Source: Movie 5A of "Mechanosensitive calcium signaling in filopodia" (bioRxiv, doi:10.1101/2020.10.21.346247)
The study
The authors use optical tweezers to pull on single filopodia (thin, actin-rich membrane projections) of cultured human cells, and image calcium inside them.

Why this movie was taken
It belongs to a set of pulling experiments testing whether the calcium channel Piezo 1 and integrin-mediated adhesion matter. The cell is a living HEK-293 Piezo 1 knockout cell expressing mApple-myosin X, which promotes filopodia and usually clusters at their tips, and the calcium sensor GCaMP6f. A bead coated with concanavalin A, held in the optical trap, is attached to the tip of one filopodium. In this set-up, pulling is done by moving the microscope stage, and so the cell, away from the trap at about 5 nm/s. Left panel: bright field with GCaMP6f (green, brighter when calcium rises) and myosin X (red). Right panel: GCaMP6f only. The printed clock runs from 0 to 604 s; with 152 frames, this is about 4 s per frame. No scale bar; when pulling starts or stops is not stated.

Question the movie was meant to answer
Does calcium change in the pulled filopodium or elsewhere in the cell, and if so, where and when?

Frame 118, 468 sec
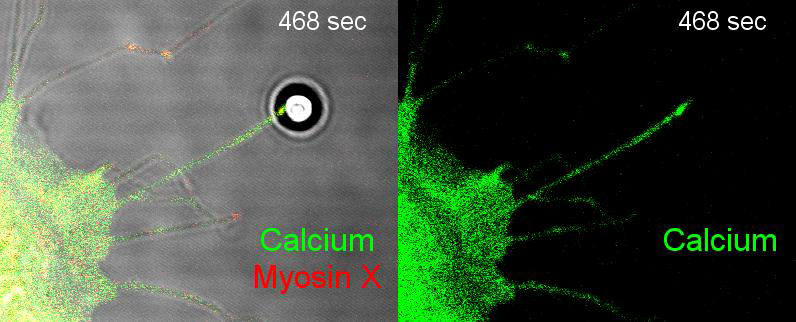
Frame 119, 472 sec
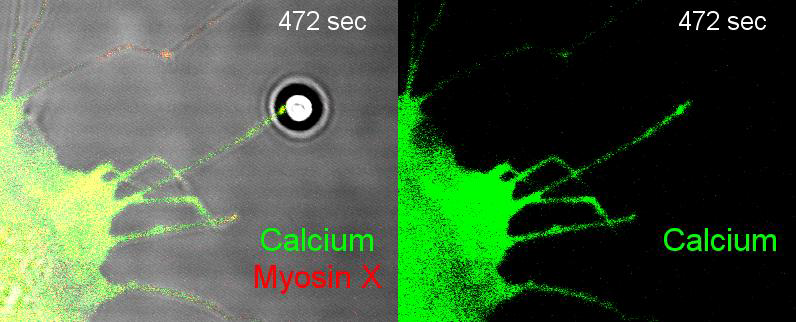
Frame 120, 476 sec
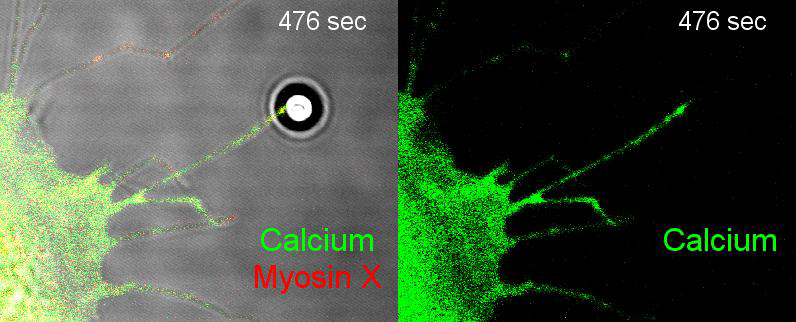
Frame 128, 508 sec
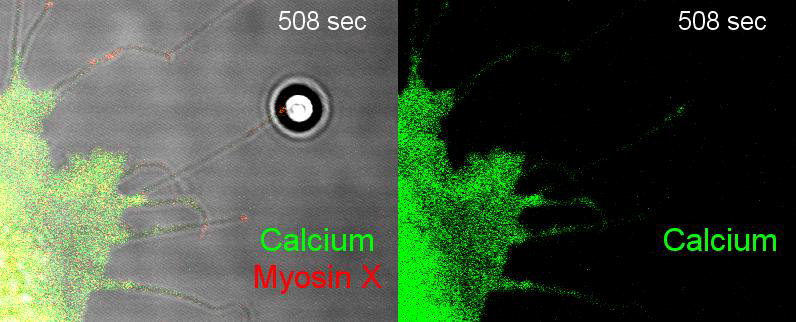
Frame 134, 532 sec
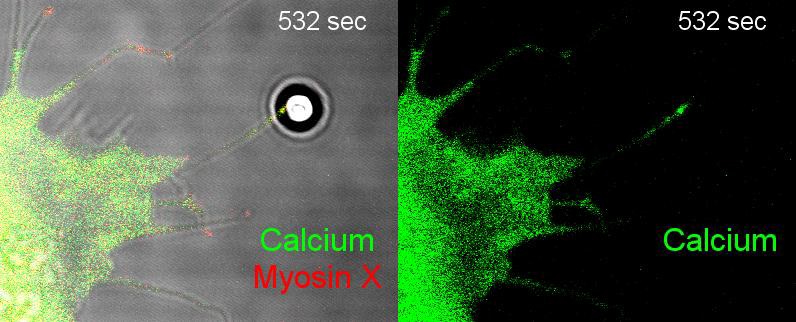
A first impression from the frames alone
One pulse in the held filopodium is followed by an explosive calcium flare in the lobe that roots it. Seen: at 468 s the held tip and shaft are bright while the lobe is still grainy. At 472 s GCaMP6f saturates the lobe and adjacent filopodia, and by 476 s the lobe is grainy again with nearly the same outline. Notes: the faster recording of the same cell (Movie 5B) orders it as held tip and shaft, shared root, middle filopodium, then lobe. Knowledge: a thin tube holds very little calcium compared with a lobe, so passive dilution should weaken a signal entering the cell. Inference: the lobe amplified it, by store release, further channel opening or a voltage change, so a single filopodium may act as an input that can trigger a regional response. Earlier strong pulses (268, 292 s) did not do this, which suggests a threshold. It is one event, so coincidence is possible.

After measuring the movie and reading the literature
Calcium flare spreads from filopodium into cell edge
Once in a ten-minute recording, a calcium pulse in a bead-attached cell projection was followed within about two to three seconds by a large calcium flare in the cell edge at its base; the authors already report this event, and their Figure 2 suggests that it came after the optical trap was switched off.

What could not be tested comes first: no movie here shows what amplified the signal, or that the held pulse caused the flare. There is one flare in one cell.

The flare itself is real. In Movie 5A the lobe is solidly saturated at 472 s and in no other of 152 frames. Movie 5B, the same event at two frames per second, resolves four steps by half-rise: held shaft at 467.0 s; branch point and middle filopodium at about 468.6 s; stem and lobe edge at 469.2-469.4 s; lower lobe and neighbouring filopodia at about 470 s. The tip is not resolved as earlier than mid shaft, nor the stem as earlier than the top of the lobe. The lobe rises in about 1.5 s and fades over about 6 s.

An added source of calcium is a reasonable inference. At 471 s the lobe holds at least 1025 units of excess fluorescence, against 193 in held filopodium, root and middle filopodium together, and it falls to near baseline by 478 s while they stay bright. The display is clipped and the sensor non-linear, so this is no measure of gain. A base rise also occurs after thapsigargin, so stores need not be that source, but the lobe moved there and the channel is unknown.

The counts speak against a simple trigger. Of 23 tip episodes in Movie 5A, one coincided with a flare, and equally bright tips failed. In Movie 5B a shaft-only pulse at 462 s left root and lobe unchanged; of three strong root rises, only the first gave the full flare, and the later two came with little change at the tip. Root invasion may be necessary but is not sufficient, and the root can light up by itself. No other of seven experiments viewed repeats the sharp flare.

'Held' needs care. Figure 2 appears to show this cell and marks trap-off. Aligning its tip trace, read by eye, gives a 49 s offset (r = 0.71), so trap-off near 320 s; the bead jumps somewhat earlier, at 300-304 s. Both precede the flare by about 150 s or more, so it probably belongs to the oscillations that continue after the trap is off.

The central claim is in the source: the legend names cortex activation at 472 s, and the text counts 4 of 11 experiments against 1 of 11 without pulling. What is left is the sub-second order, the failures and the timing after trap-off. Voltage and calcium imaging at the root in many cells would test the gate.

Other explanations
1. Root, middle filopodium or lobe ignited on their own, the held pulse being only correlated (about 20%). For: root rises at 482-487 and 493 s with little change at the tip. Against: proximal shaft rises between shaft and junction at 467-468.5 s.
2. Coincident cell-autonomous lobe event (about 12%). For: tip bright in 33% of frames, so time coincidence is weak; Movie 2A's cell jumps 176 to 231 in one frame without a filopodial pulse seen, though focus change is not excluded. Against: spatial order; authors' 1 of 11 without pulling.
3. Passive diffusion with a non-linear sensor (about 7%). For: the front, about 3.7 um in 0.76 s, is slow enough for diffusion (inference). Against: integrated signal and mismatched decay.
4. Imaging artefact (<1%): graded and local in 5B.

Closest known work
Nearest, opened: source preprint 10.1101/2020.10.21.346247. Same event and same claim of spread; left over are only the order at 0.5 s, the failed pulses and the timing relative to trap-off.
PMC3907062 (opened by passages): tip-started calcium entries in Xenopus growth-cone filopodia, independent of growth-cone transients; no ignition of the base described in those passages. It cites Gomez et al. 2001 (Science), not opened; that it shows spread into the growth cone is memory only.
Abstracts only: PMC5146291 (L-type channels at cancer-cell filopodia), PMC4337650 (tweezer traction and ER calcium), PMC6689027 (pulling on myosin X filopodia).

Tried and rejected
Gain, focus or spliced frame: rejected. Other flares in 5A: detector found only 472 s, but 4 s sampling can miss brief ones. Tip-amplitude threshold: rejected, equal tip peaks failed. Duration threshold: the 44 s run from 464 s is the longest, but the lobe fired about 3 s after onset.
Measurements that went against or are weak: 1 of 23 tip episodes and 1 of 3 root rises gave the flare; root rises without a new tip pulse; no resolved tip-to-mid-shaft delay; stem and lobe top rise together; middle filopodium (distal) and bottom filopodium cross 4 sd at 467.5 and 468.0 s, before their half-rise, so the early order is soft; lobe excess already drifted to 42-56 before the rise; bead jump and Figure 2 trap-off differ by about 16-20 s. In Movie 6 the lobe moved into the box. The Movie 2A held-tip control read a constant 142 and is unusable, probably the printed label.

